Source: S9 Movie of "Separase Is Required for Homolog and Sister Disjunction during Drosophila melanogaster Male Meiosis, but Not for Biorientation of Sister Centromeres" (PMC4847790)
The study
The authors film meiosis in Drosophila melanogaster males, in cysts released from dissected testes, and ask what the protease separase does there. They deplete subunits of the separase complex only in spermatocytes; one of these subunits is THR (three rows).

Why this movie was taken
It follows one cell through the second meiotic division in an mnm mutant male with spermatocyte-specific THR depletion by transgenic RNAi. MNM is part of the system that holds homologous chromosomes together in males; without it, unpaired chromosomes are distributed at random in meiosis I. Green is Cid-EGFP (Cenp-A), marking centromeres; His2Av-mRFP marks chromatin and is shown in magenta; overlap looks white. Single panel with grey side bands. Spinning disc confocal stacks of 12 planes 1 µm apart, one per minute; the printed clock runs from 0 to 101 min. Scale bar 5 µm. Companion movies show a control and THR depletion without the mnm mutation.

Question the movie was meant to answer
How do the centromeres and the chromatin behave during the second meiotic division in these cells?

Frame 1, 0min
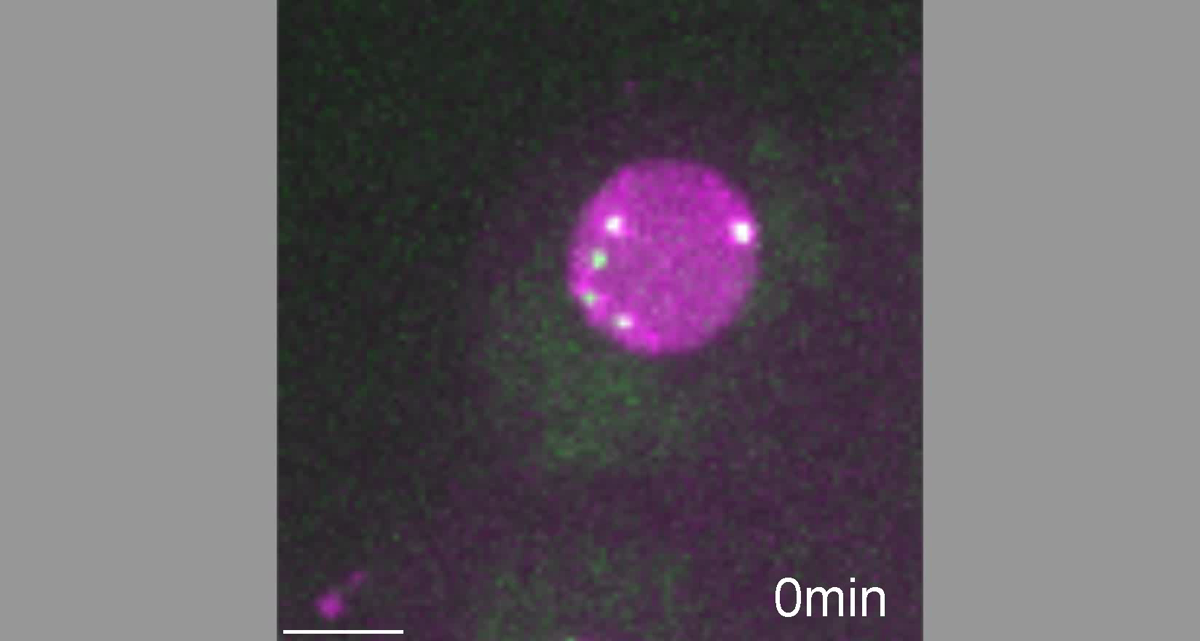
This is a secondary spermatocyte, the product of meiosis I. Normally it carries four chromosomes (X or Y, 2, 3 and 4), each made of two sister chromatids still held together, mainly around the centromere. In meiosis II, sister kinetochores attach to opposite spindle poles. Separase, a protease that works in a complex with THR, is then released from inhibition at anaphase and removes the remaining cohesion, and one sister of each pair goes to each pole. The experiment asks whether sisters can still part when THR is depleted. The mnm mutation probably helps isolate that question: with homologs already unlinked, their separation in meiosis I should not depend on separase, though the cell may inherit an abnormal number of chromosomes.

At time zero the cell is still between divisions or in early prophase II. His2Av fills a smooth, round nucleus about 8 µm across, so the chromatin is decondensed, with no individual chromosomes resolved and probably an intact envelope. About five Cid foci of unequal brightness lie mostly near the nuclear edge, four along one side and a bright one opposite. Five would fit random segregation in meiosis I, but a focus could be a sister pair, a single separated sister or several clustered centromeres, so the count does not give the chromosome number.

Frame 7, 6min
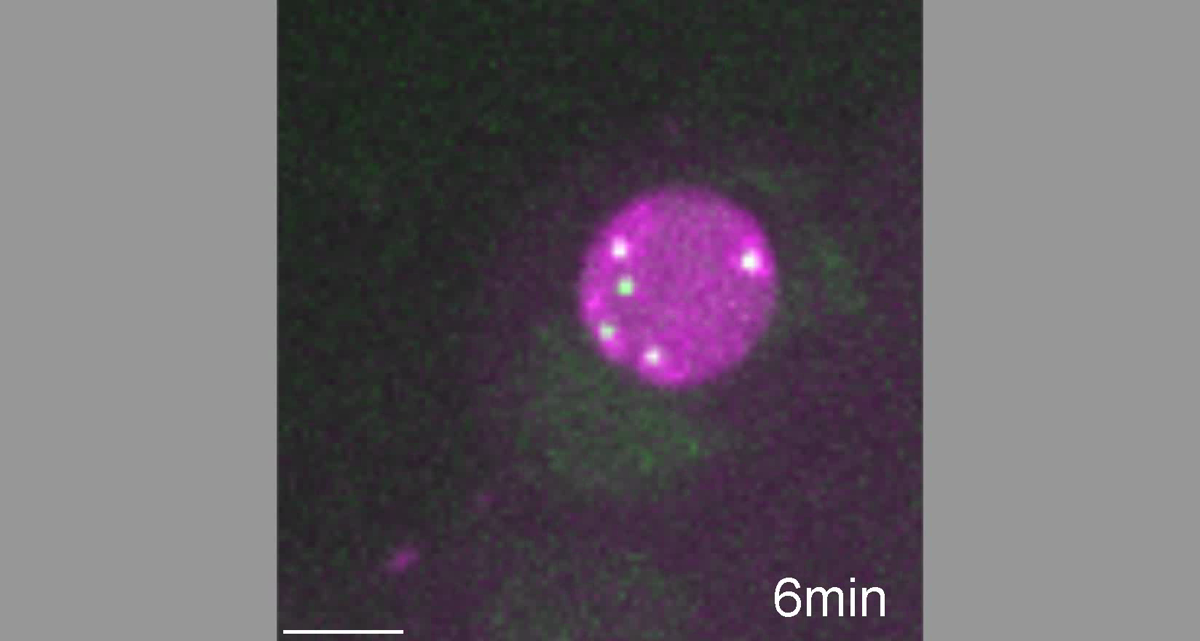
The cell is still in the interval before division, with its nucleus closed and no sign yet of entry into meiosis II. His2Av keeps a smooth, sharp, round outline just over 8 µm across, so the chromosomes have not condensed and the envelope is probably still intact.

The same five Cid foci persist, and none splits or fuses over the six minutes, so each behaves as a stable centromere unit. The nucleus drifts by a little over 1 µm, at first together with the cytoplasm beside it, but the centromeres largely keep their places inside it. Four foci end within about 3° of their starting direction from the nuclear centre. The fifth, at the end of the group of four, shifts along the edge by about 10°, mostly in the first two minutes. The nucleus is therefore not turning as a whole, and this shift is more like slight tilt or local chromatin movement. Another focus in the group now lies about 0.5 µm further inside the outline, but in a projected stack it could still sit against the envelope above or below.

Several foci coincide with denser His2Av patches near the periphery, probably pericentromeric heterochromatin. Whether sisters remain joined within each focus cannot yet be judged.

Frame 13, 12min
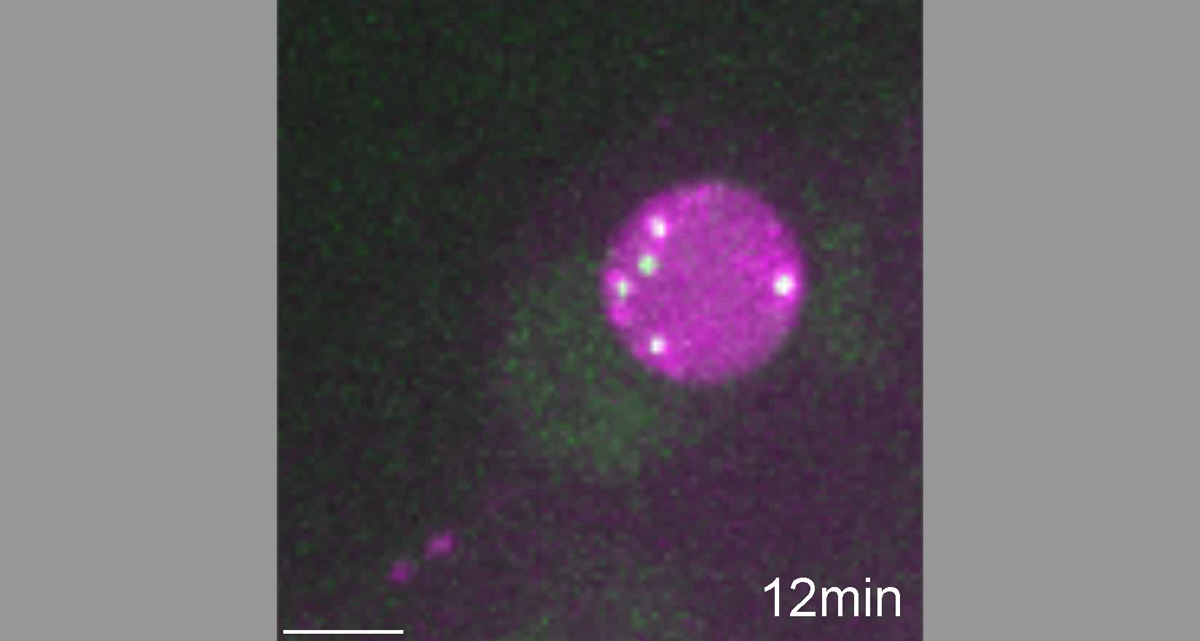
The cell is still waiting to enter meiosis II. The nucleus stays round, just over 8 µm across, and the His2Av signal shows no condensation into separate chromosomes, so the envelope is probably still closed.

The main event is a turn of the nucleus. The lone bright Cid focus and the four on the opposite side all sweep the same way around the nuclear centre by roughly 20°, mostly after 10 min. Shared movement on both sides means the nucleus is turning as one unit, rather than microtubules pulling on individual kinetochores, and it differs from the small local shift seen before 6 min. The faint Cid-channel haze in the cytoplasm appears to move round with them, so the whole cell may be rolling rather than the nucleus spinning inside it.

One focus in the group of four also moves closer to its neighbour, from about 2 to 1.5 µm apart. This may be a tilt seen in projection or a little local chromatin movement. The five foci remain distinct and none splits, which leaves sister cohesion untested.

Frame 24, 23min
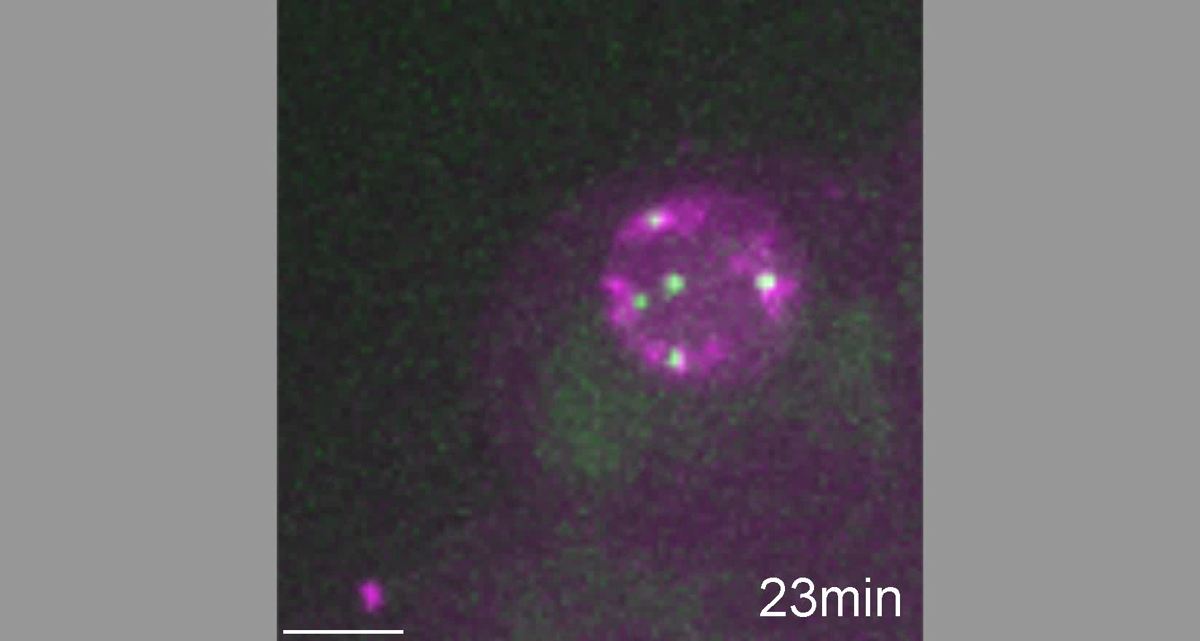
The cell has entered meiosis II: its chromosomes are condensing and its nucleus is becoming leaky. From about 18 min His2Av gathers into patches, and by 23 min these are distinct masses at the nuclear edge, most containing or bordering a Cid focus. Between 21 and 23 min the His2Av signal between them falls sharply while a faint haze spreads through the surrounding cytoplasm. Unbound histone is probably escaping as the envelope becomes permeable. Condensation began first, so it does not depend on this leak. The chromosomes still outline the sphere, so any spindle attachments have not yet gathered them.

The five Cid foci persist unsplit. Mostly between 14 and 16 min, one focus in the group of four moves inward as the lone bright focus also shifts inward from the other side, which a tilting nucleus could explain. That inner focus now carries very little His2Av and may belong to the tiny chromosome 4, though this is a guess. Sister separation remains untested.

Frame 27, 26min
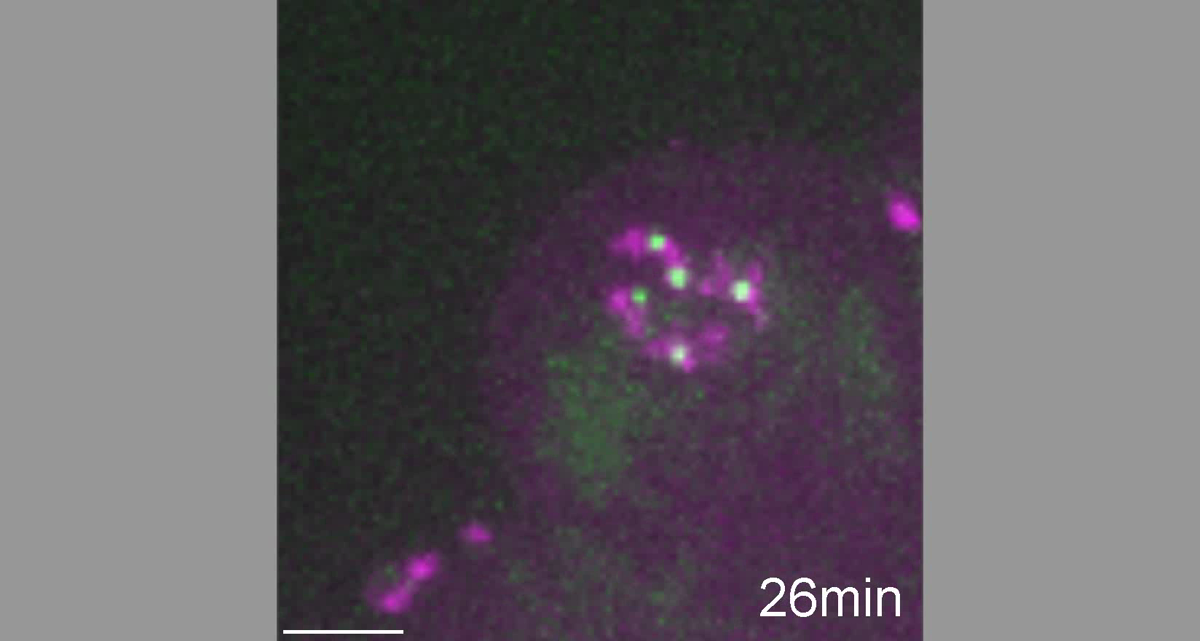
The cell is now in late prophase to prometaphase II: the nuclear barrier has been breached and the condensed chromosomes can begin to meet spindle microtubules. The His2Av signal between them falls close to the level of the cytoplasm by about 25 min, which supports the leak proposed earlier, and the patches sharpen into discrete masses. The leak need not mean that the envelope has gone: in these spermatocytes it opens near the poles while its side walls persist through both divisions (PMC5957430). The mass at the lone bright Cid focus has several short projections, probably chromosome arms, perhaps of a large metacentric autosome.

After 24 min the chromosomes also draw inward. The shell they formed shrinks from about 8 to 6-6.5 µm, with centromeres on opposite sides moving closer. Spindle microtubules may be starting to gather them, but shrinkage of the leaking envelope would look similar, and no metaphase plate has formed.

The five Cid foci remain single, with no visible sister splitting. The inner focus now meets a chromatin strand from a neighbouring mass, so its assignment to chromosome 4 is less secure, although projection could create that contact.

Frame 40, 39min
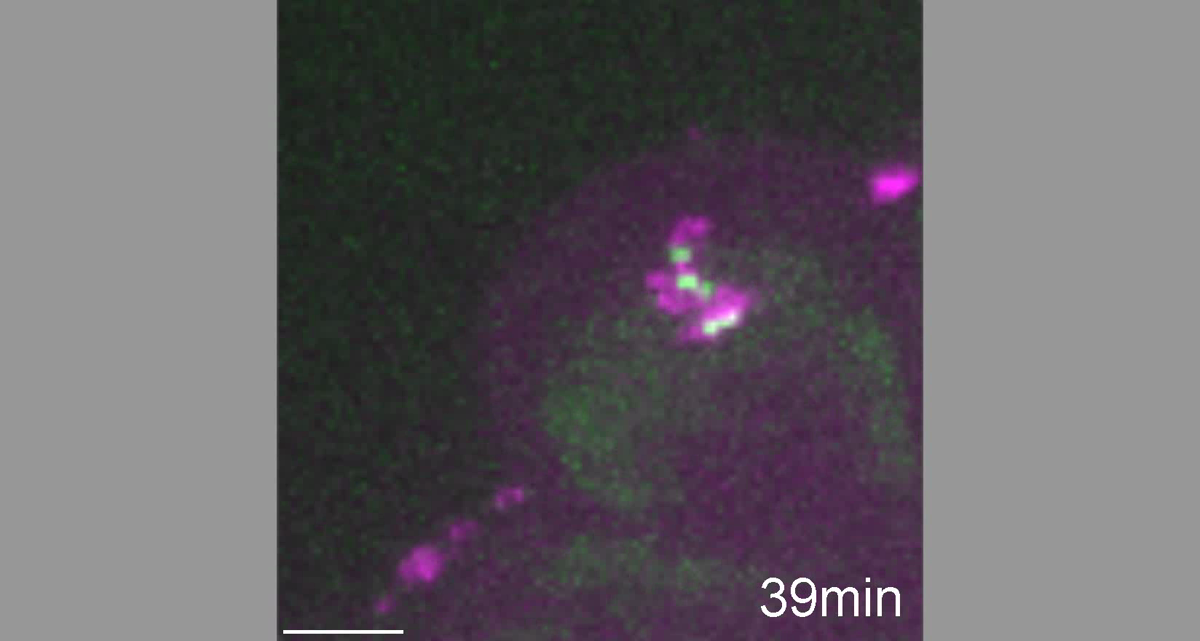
The spindle is probably now congressing the chromosomes, taking the cell from prometaphase II toward metaphase II. Until 32 min the chromosomes stay in an open ring about 6 µm across, but they shift relative to one another. The bright Cid focus on the far side moves inward by 28 min and lies back at the ring's edge by 32 min, as expected of kinetochores making and changing attachments. The ring then closes abruptly between 32 and 35 min. By 39 min the centromeres lie along an oblique line about 3.5 µm long within an irregular chromatin band, a plate-like arrangement that envelope collapse alone would not explain. Arms still project, so alignment may be incomplete.

The elongated lower Cid signal forms from two foci that had approached each other, so it need not be sisters stretching apart; five centromere units still account for everything seen. One focus lies almost free of His2Av at 32 and 35 min, reviving the chromosome 4 guess.

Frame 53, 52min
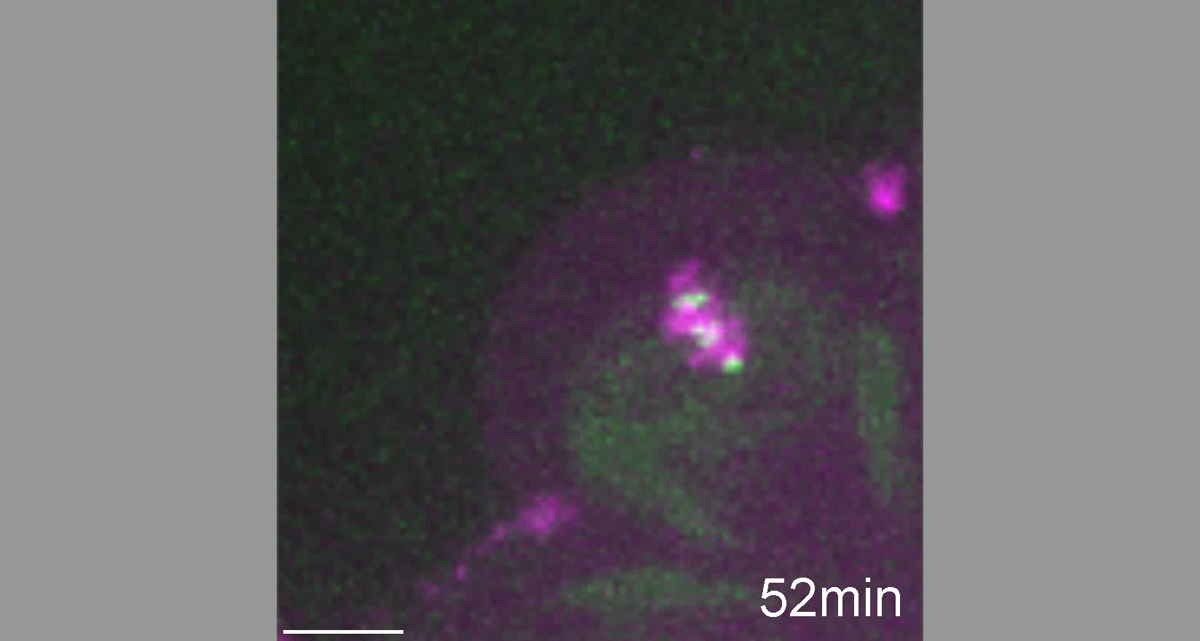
The chromosomes settle into a tighter, more complete metaphase II plate, and sister separation has not begun. At 39 min the His2Av mass was ragged and about 4 µm across at its widest. By 52 min the side arms have drawn in, leaving an oblong band about 5 µm long and 2 µm wide. Congression is probably finishing as kinetochores are pulled toward both poles, though neither spindle nor tension is visible directly.

The Cid foci keep changing places within the plate. The two lower foci merge around 43 min, and by 46 min one lies at the plate's end and another nearer the middle, probably the same pair. The upper two, stacked along the plate until 46 min, lie side by side across it from 48 min. That resembles sisters stretched toward opposite poles, but these foci were already distinct, so reorientation is likelier. The middle signal probably combines two foci, so the five units still suffice. No centromere has left the plate, so cohesion release remains untested.

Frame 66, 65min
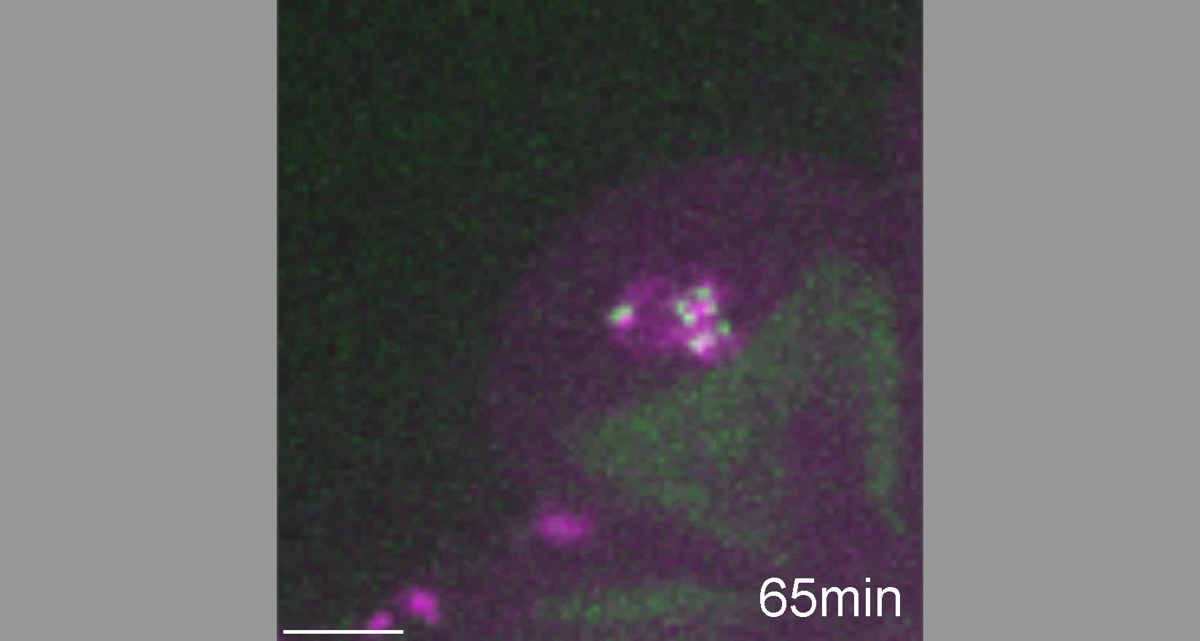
The spindle pulls sister centromeres apart within the metaphase II plate, then the cell passes abruptly into a lopsided poleward movement that looks like anaphase onset. The plate persists through 58 min. From 59 min the Cid units resolve, and by 62-63 min at least nine foci are distinct, many as neighbours about 0.6-1 µm apart across the plate. Five units that stayed single until then thus become nearly ten, as expected if each was one chromosome whose two sister centromeres now face opposite poles. In the companion control, too, single foci become pairs before anaphase, and in other work sisters resolve only in metaphase II (PMC5957430). The upper side-by-side pair resolves into four foci, which supports two chromosomes there rather than one stretched sister pair. Such stretching does not require the arms to have separated.

Between 63 and 65 min two of those upper four move off together at just under 1 µm per minute, opening a gap of about 2.5 µm and leaving at least six foci behind. His2Av, fading since about 61 min, stretches between them. Such connecting chromatin is expected if cohesion persists after THR depletion, but could also be lagging arms in early anaphase. The pair that moved may be one sister from each of two chromosomes or both centromeres of one, so unequal segregation is not yet established.

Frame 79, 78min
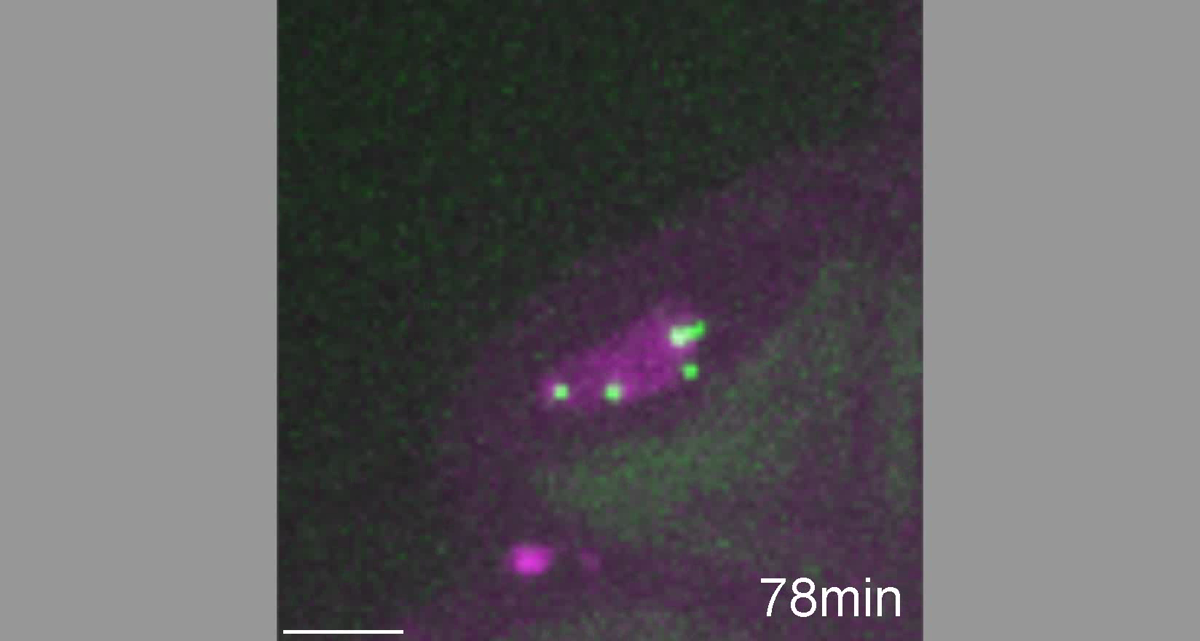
The spindle is probably pulling centromeres toward opposite poles while the chromatin between them stays joined. The outermost Cid foci move apart from about 4.5 µm to 6.3 µm, fastest before 72 min, and the His2Av mass stretches with them into one body about 7.5 µm long, with no gap. In the companion control, sister centromere groups are already more than 11 µm apart four minutes after they start to part. Arms that were merely lagging should have cleared within a few minutes, so persistent sister cohesion now looks likelier, as expected if separase cannot act without THR, although tangled DNA could also hold sisters together.

The lower centromere cluster separates clearly from about 68 min: one bright focus moves toward the leading pair, now seen as a single focus, and ends about 3.4 µm from two fainter ones that stay behind and then merge. At least one sister pair has probably parted here. Several foci now sit at the chromatin edge, as if leading the pull. The two leading foci hold a little under 40% of the Cid signal and the two clusters at the other end the rest, but clustering prevents a firm centromere count.

His2Av keeps fading until about 72 min, then stays smooth and loses its separate masses, perhaps because the chromatin is decondensing as the cell leaves meiosis without dividing it. The free edge of the cell flattens along the same axis. No furrow indents it, but the far side of the cell is out of view.

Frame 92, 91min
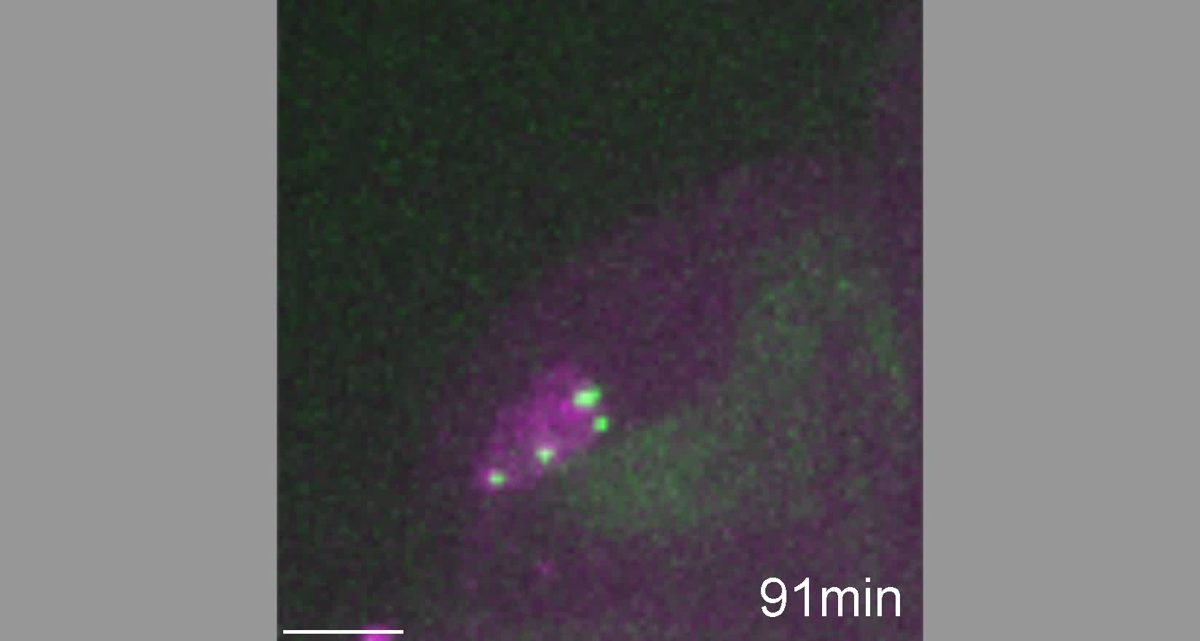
The cell has stopped pulling its centromeres apart and is probably leaving meiosis II with all its chromatin in one body. The outermost Cid foci stay about 6 µm apart until 89 min and end slightly closer, at 5-5.5 µm, though tilt could account for the final decrease. His2Av remains smooth and continuous, becoming shorter and broader, with no gap or visible furrow. Spindle force has probably faded, leaving the joined chromatin to relax. Thirteen more minutes without disjunction weakens the idea of slow or lagging arms. It fits cohesion persisting without THR, although tangled DNA remains possible.

The foci keep their lopsided arrangement: two along the narrow end, still just over 2 µm apart, and about three at the broad end, where the upper pair closes into nearly one spot by 91 min.

The whole mass drifts nearly 5 µm through the cell and turns by 15-20°, mostly between 84 and 87 min. Because the foci turn together, the mass is moving as one unit, rather than its centromeres segregating.

